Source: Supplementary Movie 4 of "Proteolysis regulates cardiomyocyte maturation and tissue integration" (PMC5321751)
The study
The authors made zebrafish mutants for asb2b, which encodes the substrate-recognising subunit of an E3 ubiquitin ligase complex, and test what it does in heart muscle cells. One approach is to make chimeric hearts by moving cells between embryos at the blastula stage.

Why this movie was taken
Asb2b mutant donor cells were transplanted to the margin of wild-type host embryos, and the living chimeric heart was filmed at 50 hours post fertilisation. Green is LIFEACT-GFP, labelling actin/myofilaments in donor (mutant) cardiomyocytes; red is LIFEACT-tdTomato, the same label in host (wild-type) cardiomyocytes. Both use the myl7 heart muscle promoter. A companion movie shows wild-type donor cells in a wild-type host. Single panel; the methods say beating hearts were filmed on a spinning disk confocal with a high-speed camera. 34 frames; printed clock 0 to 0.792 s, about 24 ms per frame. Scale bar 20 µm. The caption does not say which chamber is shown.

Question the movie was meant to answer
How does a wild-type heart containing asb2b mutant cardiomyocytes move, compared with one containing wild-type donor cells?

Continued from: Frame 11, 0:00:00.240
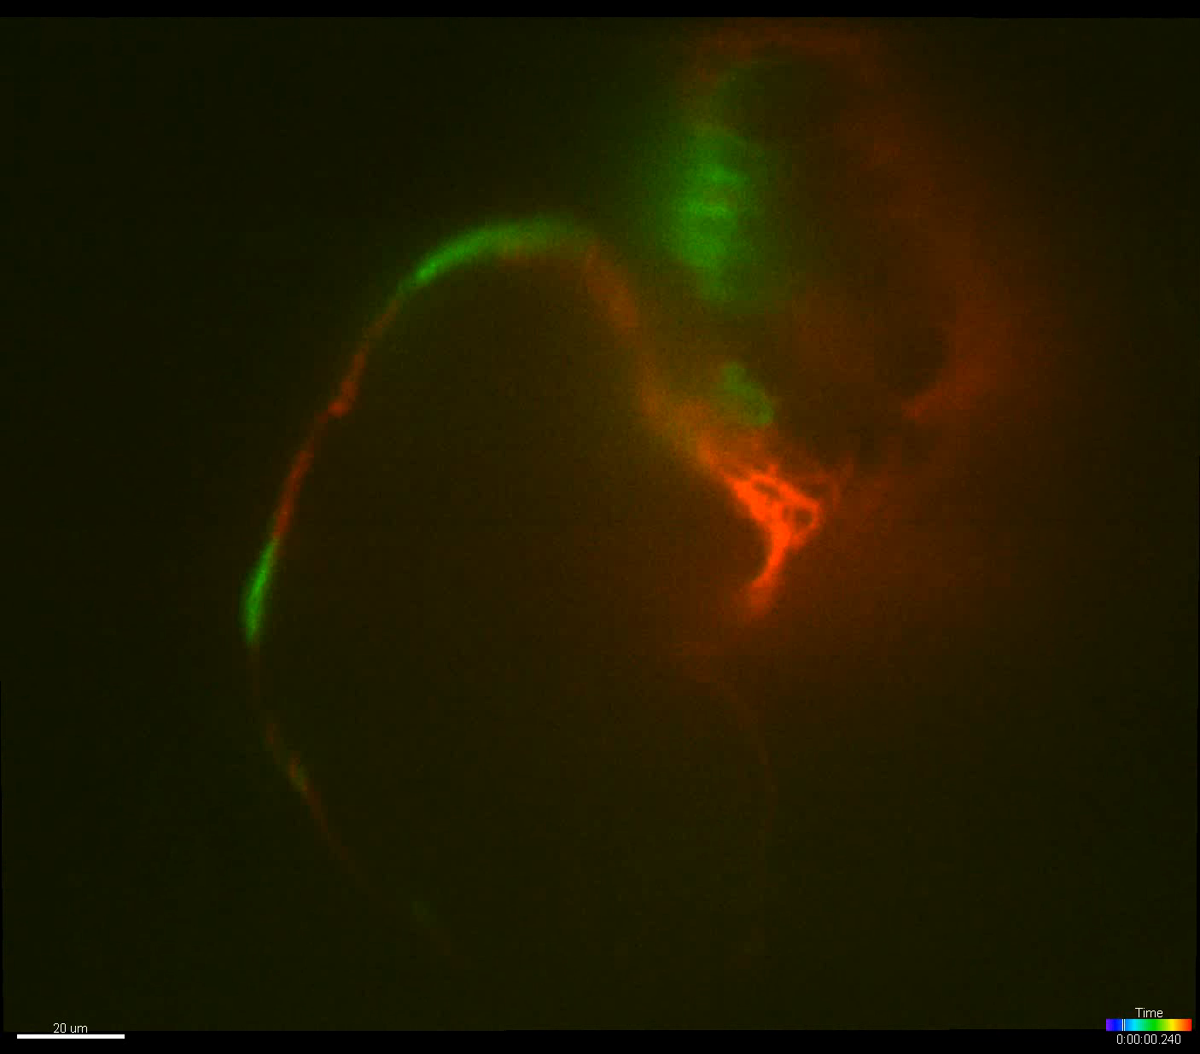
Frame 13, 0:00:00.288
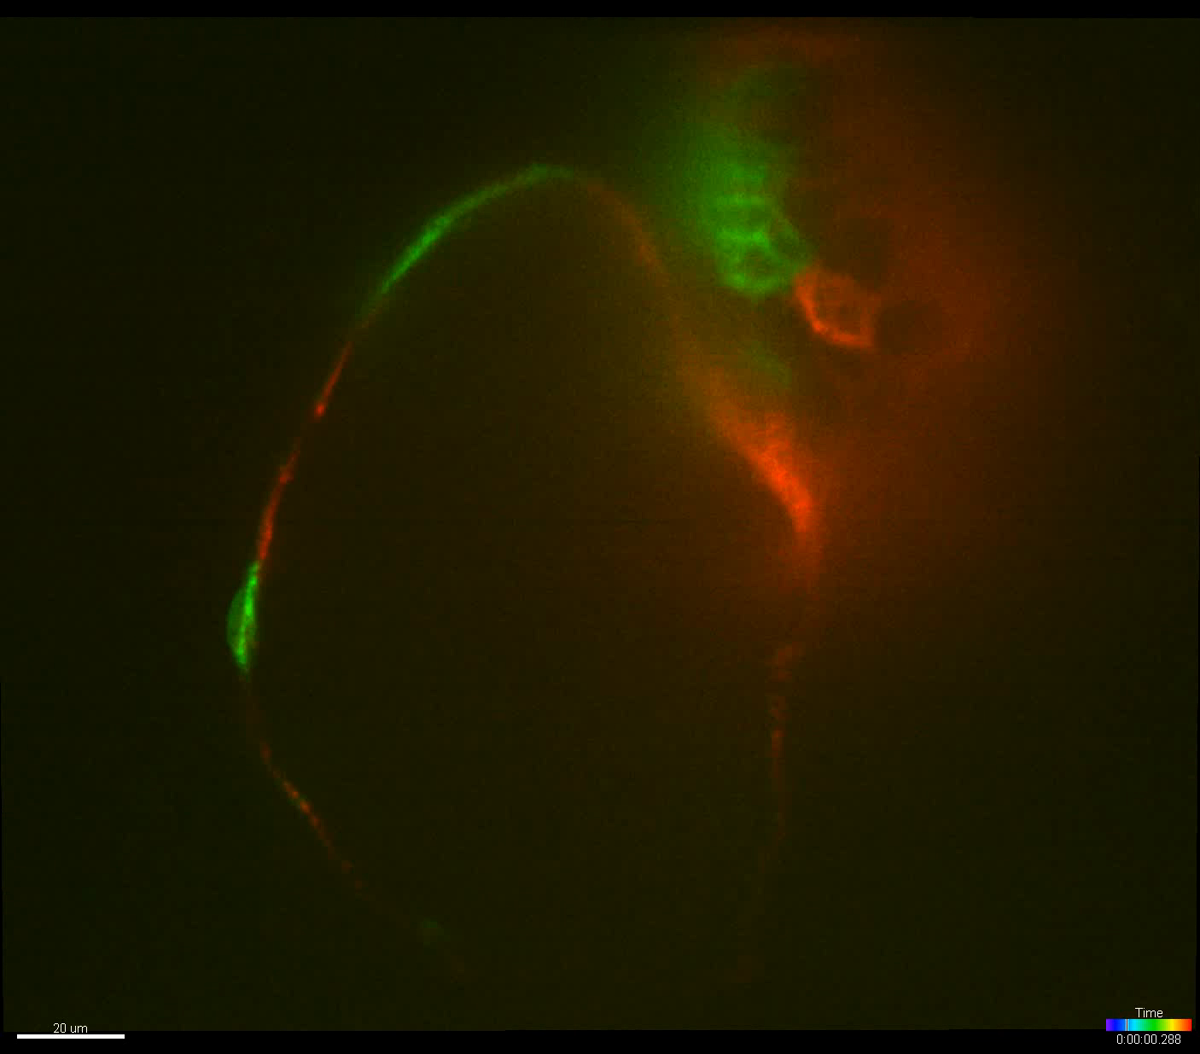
The ventricle is now squeezing hard while the atrium refills to nearly its starting size. The ventricle's mutant-bearing near wall moves another 5–7 µm away from the atrium, and its open lumen largely disappears. The boxy host cell reappears beside the mutant group, much as at the start, so the movie probably began with the ventricle contracted and one cycle takes roughly 0.3 s. The atrial roof rises about 7 µm, then 3–4 µm, and the kinked wall below the atrioventricular boundary straightens, consistent with filling that slows as the wall tightens.

The atrial host wall between the mutant patches has stopped lengthening, at about 54 µm, while the roof mutants stretch from about 35 to 42 µm, mostly in the first step. Mutant muscle can therefore lengthen after its neighbour, which weakens my suggestion of general stiffness, although the earlier roof end was blurred. The short mutant cell stays near 20 µm, and its outward bulge returns.

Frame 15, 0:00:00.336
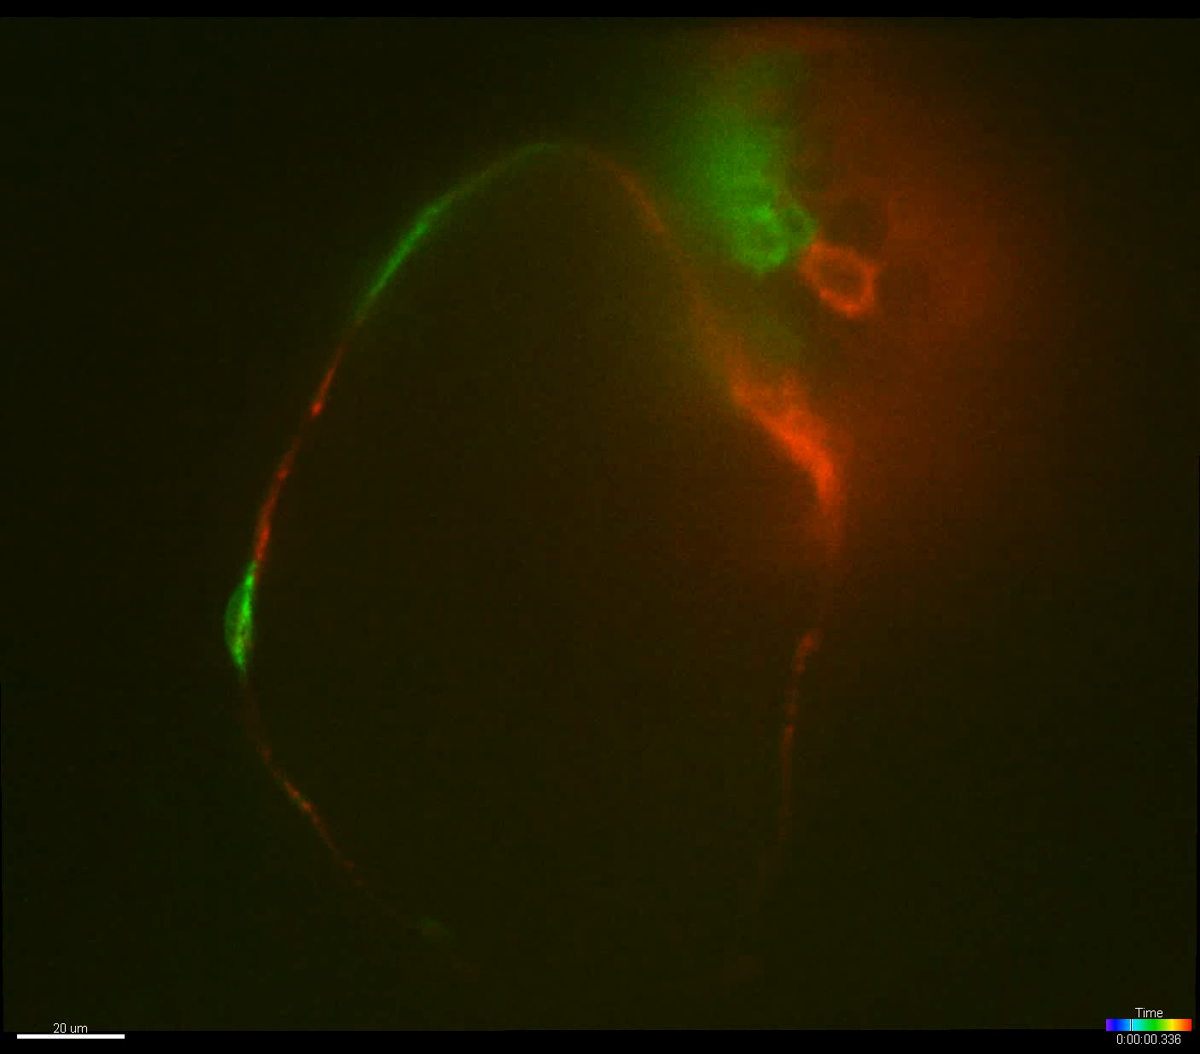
The atrium keeps filling, more slowly, while the ventricle remains contracted. The atrial roof rises about 2 µm per step, and host muscle at the atrioventricular boundary moves roughly 5 µm away from the chamber, carrying the wall below it outward. The ventricular mutant group and boxy host cell shift about 5 µm in the same direction as the roof, staying compact and attached. Ventricular shortening probably pulls this boundary outward and helps draw blood in. The far atrial wall hardly moves. This closely repeats the first 48 ms, about 0.28 s later, so the heart beats at roughly 215 beats per minute.

The short mutant cell holds at about 20 µm, and a bead in the adjoining host wall keeps its distance from it. The roof mutants seem to stretch further, from about 42 to 48 µm, growing thinner and dimmer near the apex, though that end may be leaving focus. They could be more compliant than host muscle, but they also lie in the part of the wall that is expanding.

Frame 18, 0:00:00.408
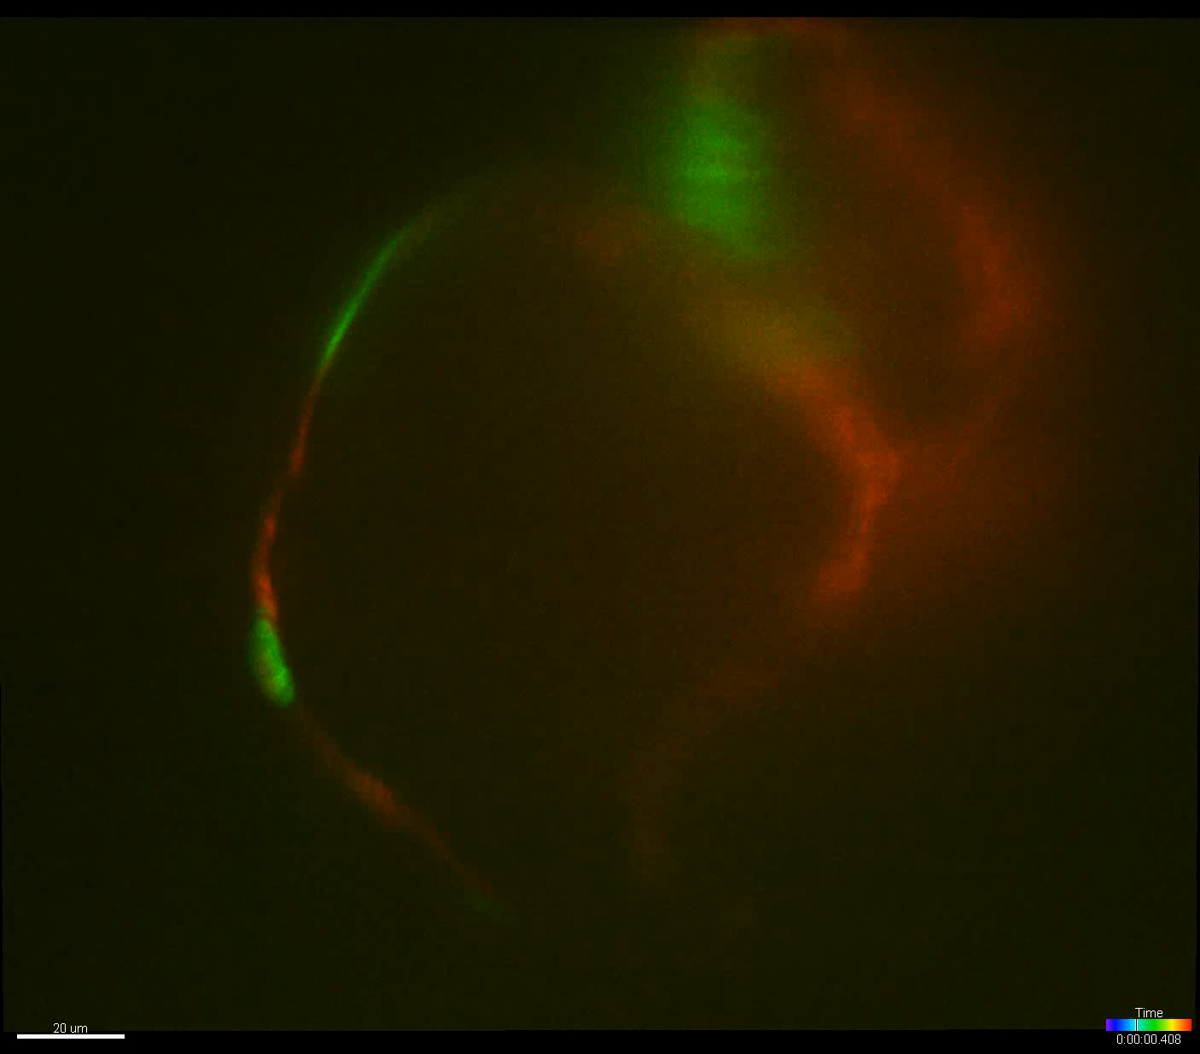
The second atrial contraction has begun, again from the inflow end, as the ventricle relaxes. The atrial roof hardly moves at first while the inflow walls swing together, then drops roughly 7 µm in the last 24 ms. Host muscle at the atrioventricular boundary is carried outward about 10 µm overall, and the ventricle opens from a compact mass into a dark lumen beneath an arc of host wall. The timing fits atrial blood entering a relaxing ventricle. The same stages come about 0.265 s after the first beat, or about 225 beats per minute. The filling stages were about 0.28 s apart, so this filling lasted some 10 ms less than the last: small variation in a regular rhythm.

The short mutant cell again lengthens, from about 21 to 23 µm, then shortens to 16 µm and thickens, while the neighbouring host wall shortens less and turns wavy. This repeat ties the mutant cell's behaviour to the beat, so it is mechanically coupled. Recoil, compression or tilt could still contribute, leaving its own contraction unproven.

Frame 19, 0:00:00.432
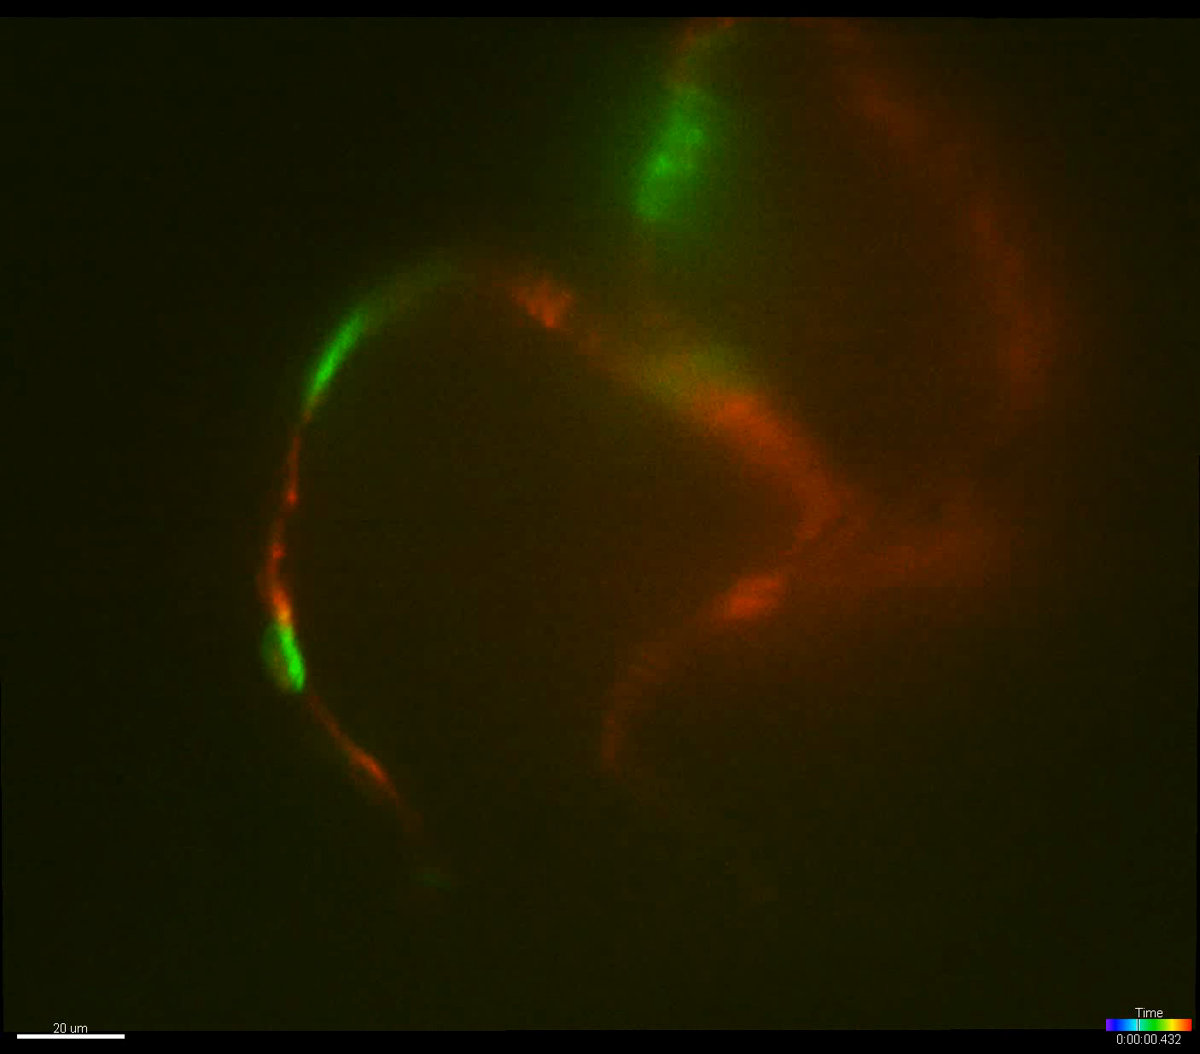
The second atrial beat has reached its strongest squeeze, repeating the first beat's pattern 0.264 s later, which supports a regular rhythm near 225 beats per minute. In 24 ms the atrial roof drops about 13 µm and the atrioventricular side moves inward by about 10 µm. The ventricle's mutant-bearing near wall swings about 10 µm toward the atrium while its far wall holds or edges outward and its lumen widens. The ventricle is probably relaxing and filling with the blood the atrium expels.

The host wall between the mutant patches shortens from about 46 to 39 µm and its actin beads again. The short mutant cell goes from about 16.5 to 14 µm, a similar fraction, with its bulge and dense lumen-side actin distinct again. This weakens the idea that mutant cells always change length less, although tilt matters in so short a cell. The sharpest fold forms in host muscle below the atrioventricular boundary, so chamber geometry alone can bend this wall.

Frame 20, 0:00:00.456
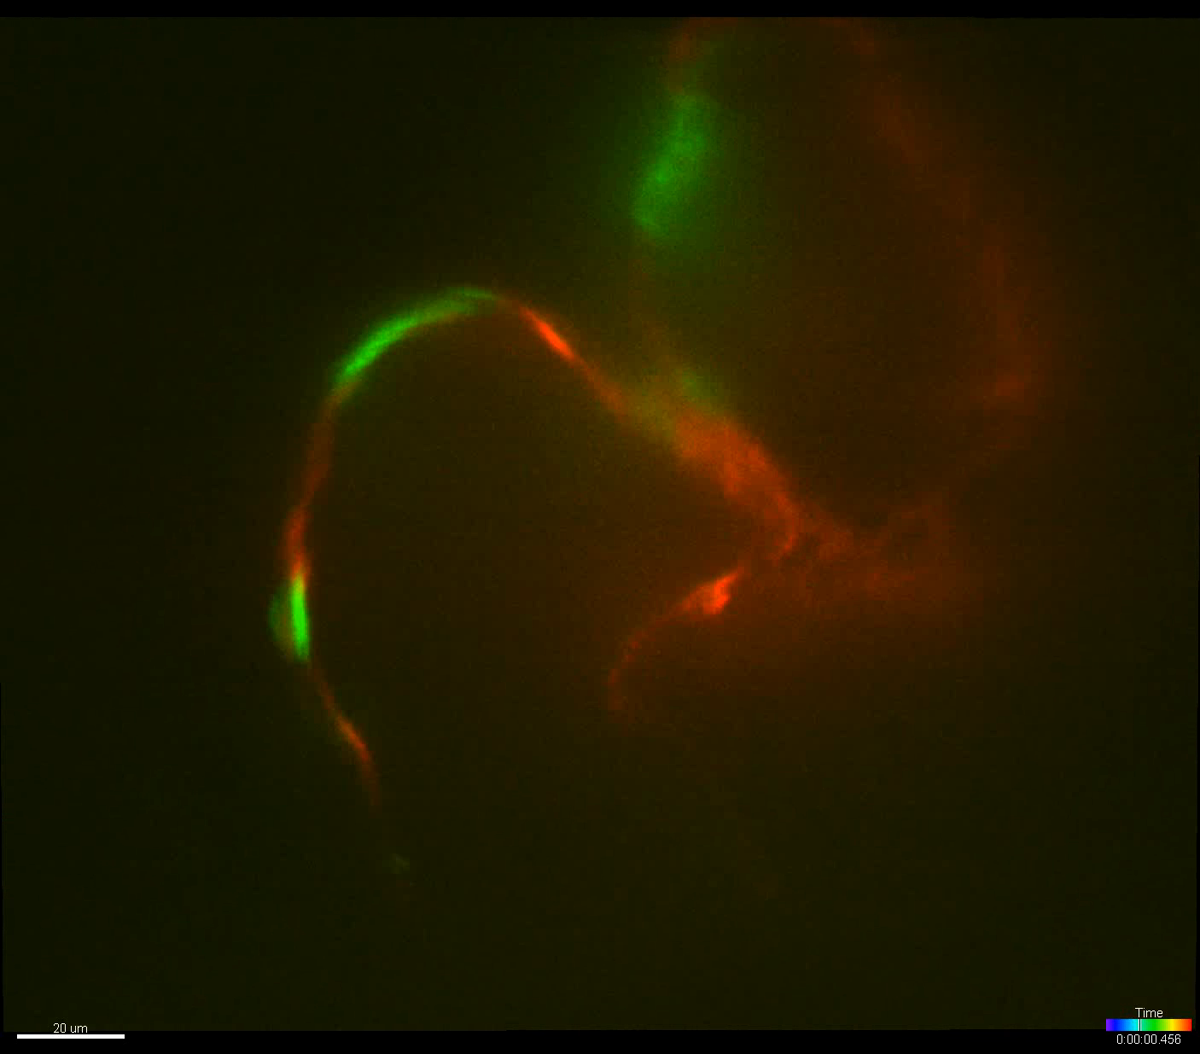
The atrium is finishing its second squeeze, with shortening again slowing over the roof and lasting longest toward the inflow end. In 24 ms the roof drops about 5 µm, against 13 µm in the last step, while the lower wall on the ventricular side rises roughly 11 µm. The ventricular near wall has stopped advancing on the atrium; its mutant group slides about 2 µm toward the atrioventricular end, as at this stage of the first beat. The lumen stays wide, so filling is probably nearly complete.

The host wall between the mutant patches shortens from about 39 to 34 µm, while the short mutant cell does not shorten further and regains about 1 µm as it is carried about 6 µm toward the roof. It may have been activated earlier, being nearer the inflow, or be stretched by host muscle still contracting. The roof mutants return to a sharp arc of about 35 µm, as in the first beat. Compared with their relaxed lengths, the host wall has shortened by nearly 40%, both mutant patches by roughly 20–30%. The roof mutants bow outward between straighter host segments. This is compatible with weaker mutant contraction, but activation time, focus, passive compression and the dome shape remain alternatives.

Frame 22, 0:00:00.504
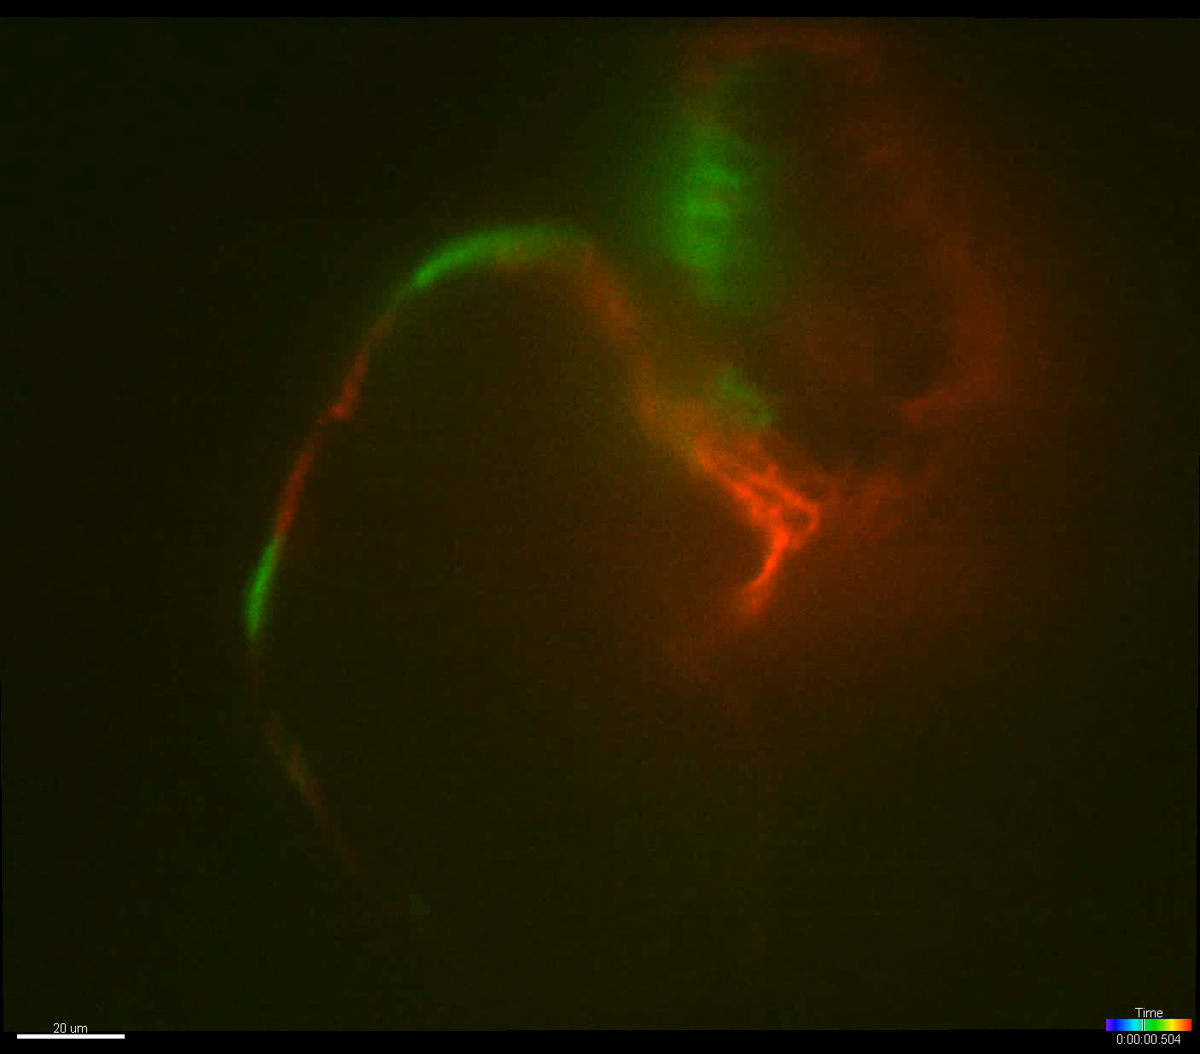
The atrium relaxes and refills as the ventricle takes over, repeating the first beat 0.264 s later. The ventricle's mutant-bearing near wall retreats about 9 µm over both steps and its far wall comes in by a few micrometres, mainly in the first, narrowing the lumen. The atrial roof rises roughly 3 µm, then 9–10 µm, and the inflow-side walls spread mainly in the second step, so ventricular pull may start recoil before most blood arrives.

The atrial host wall between the mutant patches lengthens from about 34 to 38 to 52 µm. A small step halfway along, possibly where two host cells overlap, separates its two stretches, which both lengthen. The short mutant cell lengthens only from about 15 to 18 µm, losing its bulge, yet this regains most of its relaxed length. The roof mutants stay near 35 µm, as at this stage of the first beat, with host actin again lying under their blurred ventricular end. Their delayed extension is therefore repeatable. They may be stiffer early in filling, or simply relax later. The junctions hold.

